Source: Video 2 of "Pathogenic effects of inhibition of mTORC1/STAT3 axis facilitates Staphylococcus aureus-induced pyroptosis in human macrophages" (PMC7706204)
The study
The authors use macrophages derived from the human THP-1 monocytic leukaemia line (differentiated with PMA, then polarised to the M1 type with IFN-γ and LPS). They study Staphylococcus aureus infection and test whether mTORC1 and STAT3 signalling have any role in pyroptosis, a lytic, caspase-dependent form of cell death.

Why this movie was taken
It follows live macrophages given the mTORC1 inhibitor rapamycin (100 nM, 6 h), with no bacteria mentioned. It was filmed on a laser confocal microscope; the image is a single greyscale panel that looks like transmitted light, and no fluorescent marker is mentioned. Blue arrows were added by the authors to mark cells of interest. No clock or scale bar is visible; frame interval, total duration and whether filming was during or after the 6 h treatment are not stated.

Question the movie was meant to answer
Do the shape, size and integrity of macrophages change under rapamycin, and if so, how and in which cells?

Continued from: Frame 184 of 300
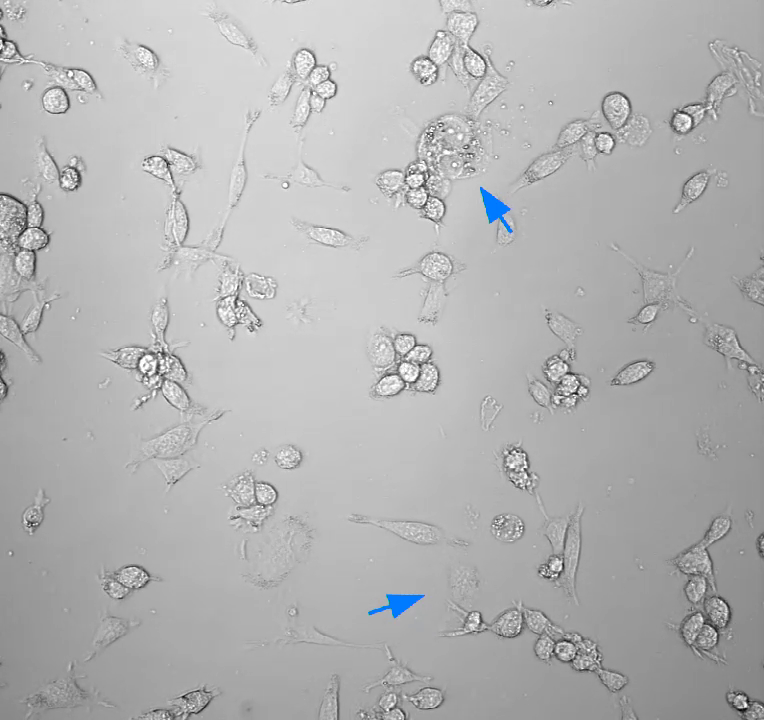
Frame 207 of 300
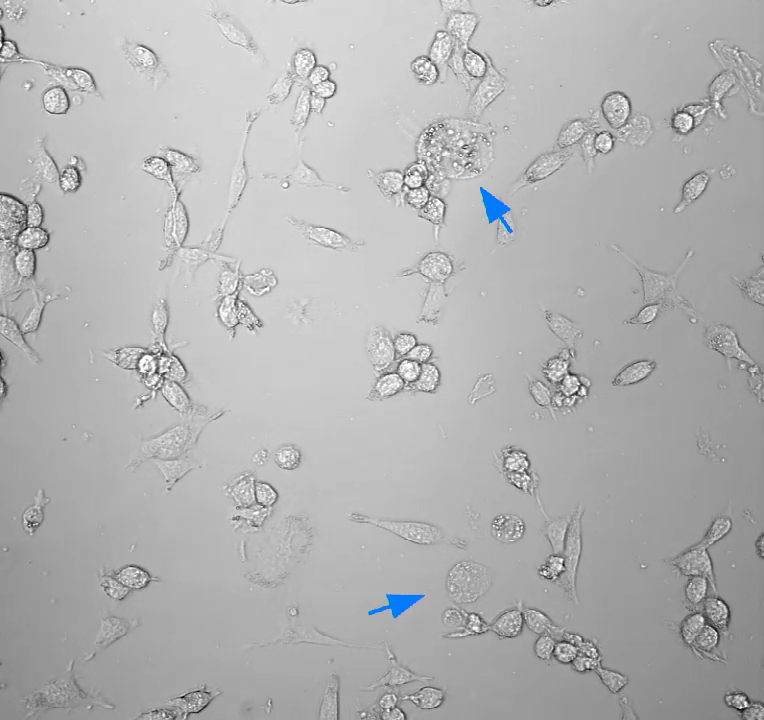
The pale macrophage by the lower arrow now begins to swell in its turn. Its faint patch is unchanged through frame 189, then gains a sharp angular edge by frame 192, within about three frames. It rounds by 199 and is a granular disc by 207. A lysed remnant could hardly do this, so it was most likely a very thin, spread cell whose membrane still held. A round, clear nucleus with a bright dot starts to emerge inside it, as in the upper cell, so diluted cytoplasm is likely, though contraction of a living cell could contribute to the rounding.

In the same few frames, a thin film between the spiky cell's processes draws up into a small round body with an inner ring. It was probably a second thin cell, or an outlying part of the first. The coincidence suggests a shared cytoplasm or local trigger; a focus shift is unlikely because the wider field does not jump.

The broad macrophage by the upper arrow stops deflating: its free margin holds its position and most granules outside disappear. The release has probably ended, because the breach resealed, clogged or no longer has pressure behind it.

Most neighbours stay anchored, and the two arrowed cells fail far apart in time, so rapamycin's part remains unproven.

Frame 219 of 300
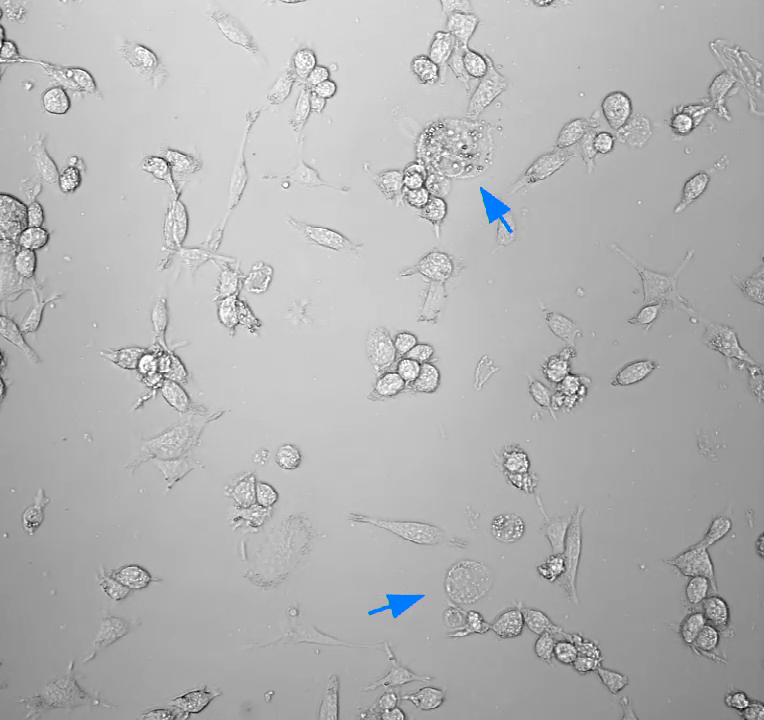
The pale macrophage by the lower arrow keeps swelling, now more slowly. Its mean radius grows by about 7 per cent between frames 207 and 219 while its rim becomes smoother, as expected if water still enters against a tightening membrane. The rounded nucleus near its edge is easier to see as the surrounding cytoplasm thins, and small granules change places from image to image instead of holding a fixed pattern. This fits organelles freed in a failing scaffold, as in the upper cell, though no granules visibly escape. The small body below it stays rounded around a granular core while the spiky cell's process lies across its upper side, so whether it is a separate cell remains open.

The broad macrophage by the upper arrow keeps its diameter. Only a few granules lie outside its outer margin, no more than before the leak, so release has probably ended.

Elsewhere, a round cell in the upper-right chain keeps a ruffled margin, and its neighbour extends a short process. Such motility needs working actin, so these neighbours probably remain viable under rapamycin. The fan-shaped body also keeps crawling.

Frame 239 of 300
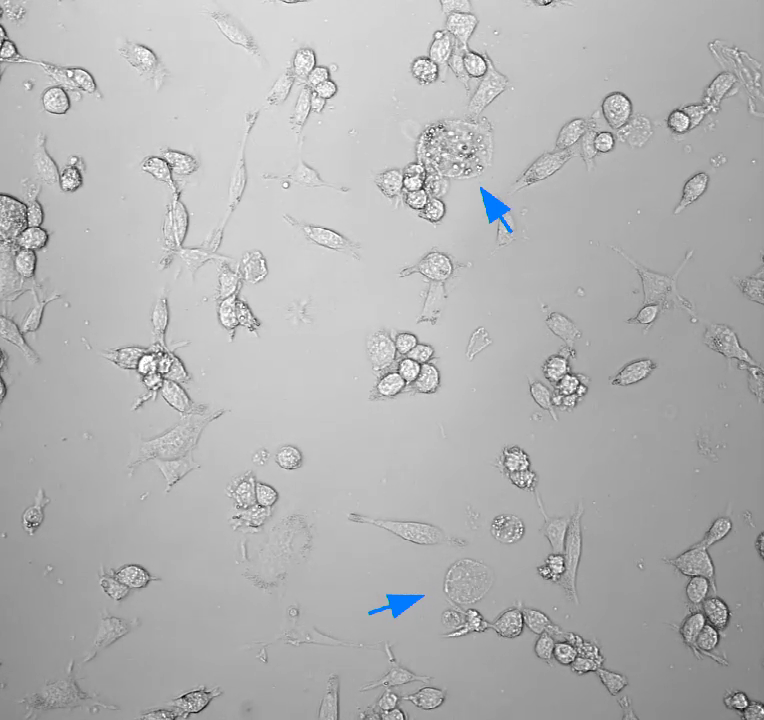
Both swollen macrophages remain standing rather than collapsing. The lower-arrow cell gains only about 4 per cent more in radius, nearly all before frame 229, and now approaches a plateau about a quarter wider than when its edge became traceable. Water entry is probably coming into balance with leakage or membrane tension. Its rounded nucleus sits near the margin facing the arrow, next to a bright crescent along the rim, while loose granules shift through the remaining cytoplasm. No granules visibly escape.

The upper cell keeps its diameter along most of its margin, and almost no granules lie beyond it, so there is no sign of renewed leakage. A very faint, clear lobe on its opposite side could be a thin membrane balloon.

Neighbours still contract. In the adjoining cluster, the lowest cell loses its tail and the leftmost draws in its point, while the ruffled cell in the upper-right chain smooths into a round one. None balloons, so these look like reversible cortical activity. The fan-shaped body keeps travelling steadily, passing between the central clusters. Only a few cells swell, and rapamycin's role remains untested.

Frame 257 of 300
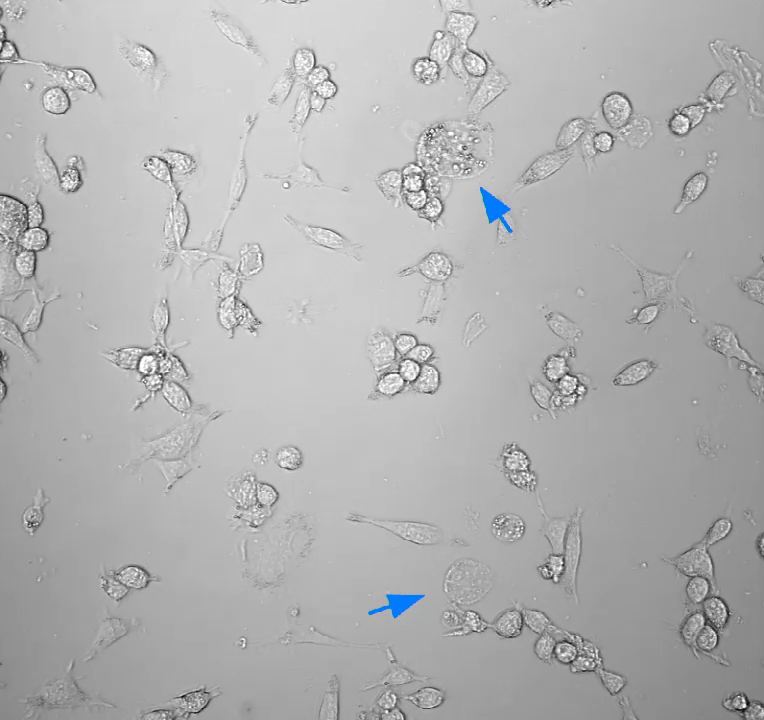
The two swollen macrophages remain in their plateau, though the upper one is probably losing some membrane tension. Its near-circular outer rim becomes slightly flatter and more angular toward its upper corner, and its nuclei and granules form a less orderly pattern, as expected if pressure falls and organelles drift in a failing scaffold. The faint clear lobe on its opposite side persists throughout, which strengthens the case for a thin membrane balloon over a passing focus effect. The lower-arrow cell keeps its diameter while its granules rearrange, some lining up across the middle; neither cell visibly bursts.

Neighbours remain active without swelling. Next to the upper cell, the lowest cell of the cluster puts out a short spike, and a cell in the chain near the upper right extends fine projections, both probably actin-driven. The fan-shaped body keeps its size while continuing across bare substrate, about one body length every 35 frames. That steady pace fits a crawling cell or motile fragment. Damage therefore stays local, with rapamycin's part untested.

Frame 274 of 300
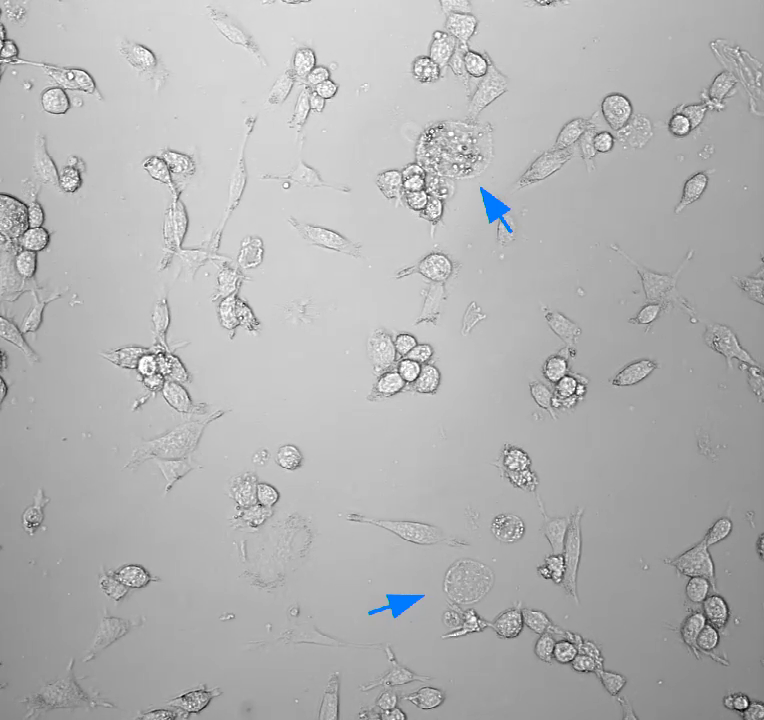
The broad macrophage by the upper arrow stays in its ballooned plateau, but its attached membrane balloon is now easier to recognise. The clear lobe on the side away from the arrow gains a more continuous curved edge by about frame 265 and keeps it through frame 274, while the dome's diameter hardly changes. Watery cytosol probably fills it where membrane has lost its cortical support, although slight focus change could also sharpen so thin an edge. In the small clear balloon between the dome and the adjoining cluster, dense bright material appears by frame 265. Granules shift within the dome without a visible burst.

The lower-arrow macrophage keeps its disc shape; the granules that had lined up across its middle disperse again, so that line was probably a passing arrangement of loose organelles.

Other macrophages remodel without ballooning. In the cluster right of centre, an uneven cell smooths into a round one, and the lowest cell beside the upper dome lengthens its spike, both consistent with working actomyosin. The fan-shaped body crawls on beside a star-shaped cell's neighbourhood, changing outline as it goes. Swelling remains confined to a few cells, without establishing rapamycin as its cause.

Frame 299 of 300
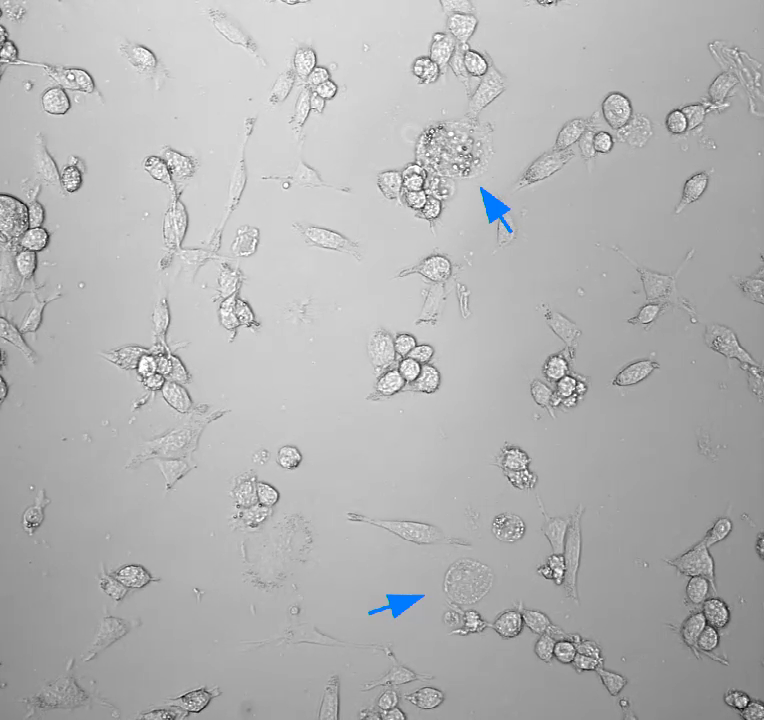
The two swollen macrophages end the movie as damaged but still standing envelopes, since neither visibly collapses. The upper cell keeps its diameter and its faint clear lobe, although its outer rim becomes fainter and less regular. Its membrane has probably lost some tension after leaking, although a small focus change could also fade the edge. The lower-arrow cell remains a near-circular disc with shifting granules around a visible nucleus, so its plateau persists.

The spiky cell below that disc shortens and thickens its lower spike without ballooning, while its upper process remains, and the lowest cell beside the upper dome shortens its spike. Both probably reflect actomyosin contraction. The fan-shaped body narrows as it reaches the star-shaped cell, completing a long, continuous path across the field that fits active crawling.

Across the movie, a few macrophages swell at different times while most stay anchored and several remain motile. This fits sporadic pyroptosis-like lytic death, but without a control or caspase and gasdermin readouts, neither the pathway nor rapamycin's role is established.

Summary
M1 THP-1 macrophages hold their shape through actin adhesions and their volume through an intact, ion-pumping membrane. If the membrane leaks, water enters and the cell swells; gasdermin D pores do this in pyroptosis. Here most macrophages stay anchored, and several contract, ruffle and recover.

The broad macrophage by the upper arrow fails first. It balloons at a corner from frames 34-37, exposes several nuclei by frame 54, rounds from about frame 61 and is a taut dome by frames 89-99. Between frames 147 and 149 its free margin jumps inward by about 4-5 per cent as granules appear outside. They peak around frame 172 and are gone by about frame 209, while the dome deflates by roughly a tenth. This probably reflects a small membrane tear, though no opening is visible. Its envelope still stands at frame 299.

The very thin cell by the lower arrow gains a sharp edge between frames 189 and 192, rounds by about 199 and keeps widening until about frame 229-239. Its mean radius grows by about a quarter from frame 194, a nucleus becomes visible and its granules move freely, but nothing visibly leaks. A thin film below it rounds up at the same moment. A granular disc nearby looks swollen from frame 1 and keeps its size, so some cells may have died before filming.

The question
This movie answers the question partly. Shape, size and probably integrity change, but in few cells. The clearest is the upper-arrow macrophage, which goes from angular and spread (frame 1) to ballooned and rounded (frames 34-99), then probably torn and leaking (frames 149-184). The lower-arrow cell rounds and swells in frames 192-239. Most others keep their volume and anchorage or remodel reversibly, so the response is sporadic. In one of the study's Stattic movies (Video 3), rounding and granular ghosts spread through much of the field, a far wider response under a different drug, dose and time. Rounding a flat cell also changes its footprint, so true volume gain is inferred. Without an untreated control, frame interval, membrane dye or caspase and gasdermin readout, the movie shows neither that rapamycin caused the swelling nor that it was pyroptosis.

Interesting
1. The first cell to fail holds several nuclei. Multinucleate or tightly joined macrophages may be more fragile, or one leak may doom a shared cytoplasm. Several nuclei: fairly sure; greater fragility: a guess from one case. Test with nuclear and membrane dyes, scoring death by nuclear number with and without rapamycin.

2. Rupture of the upper dome looks like a single event: the margin snaps inward as granules appear, release ends within about 60 frames, and the envelope survives. The tear may reseal, clog or simply lose pressure. Fairly high for a sudden breach, low for resealing. Test with propidium iodide pulses, labelled lysosomes, and NINJ1 or ESCRT-III loss.

3. A thin, fan-shaped body crawls from the cells below and right of centre, over a granular pair, to the star-shaped cell near the centre. It covers about six of its own lengths with a nearly constant area once free. A ruffled body left of centre also moves, but several times more slowly, so uniform medium flow is unlikely. Active motility: fairly sure; small cell or enucleate fragment: open. Test with nuclear and actin labels, tracking beads and an actin inhibitor.

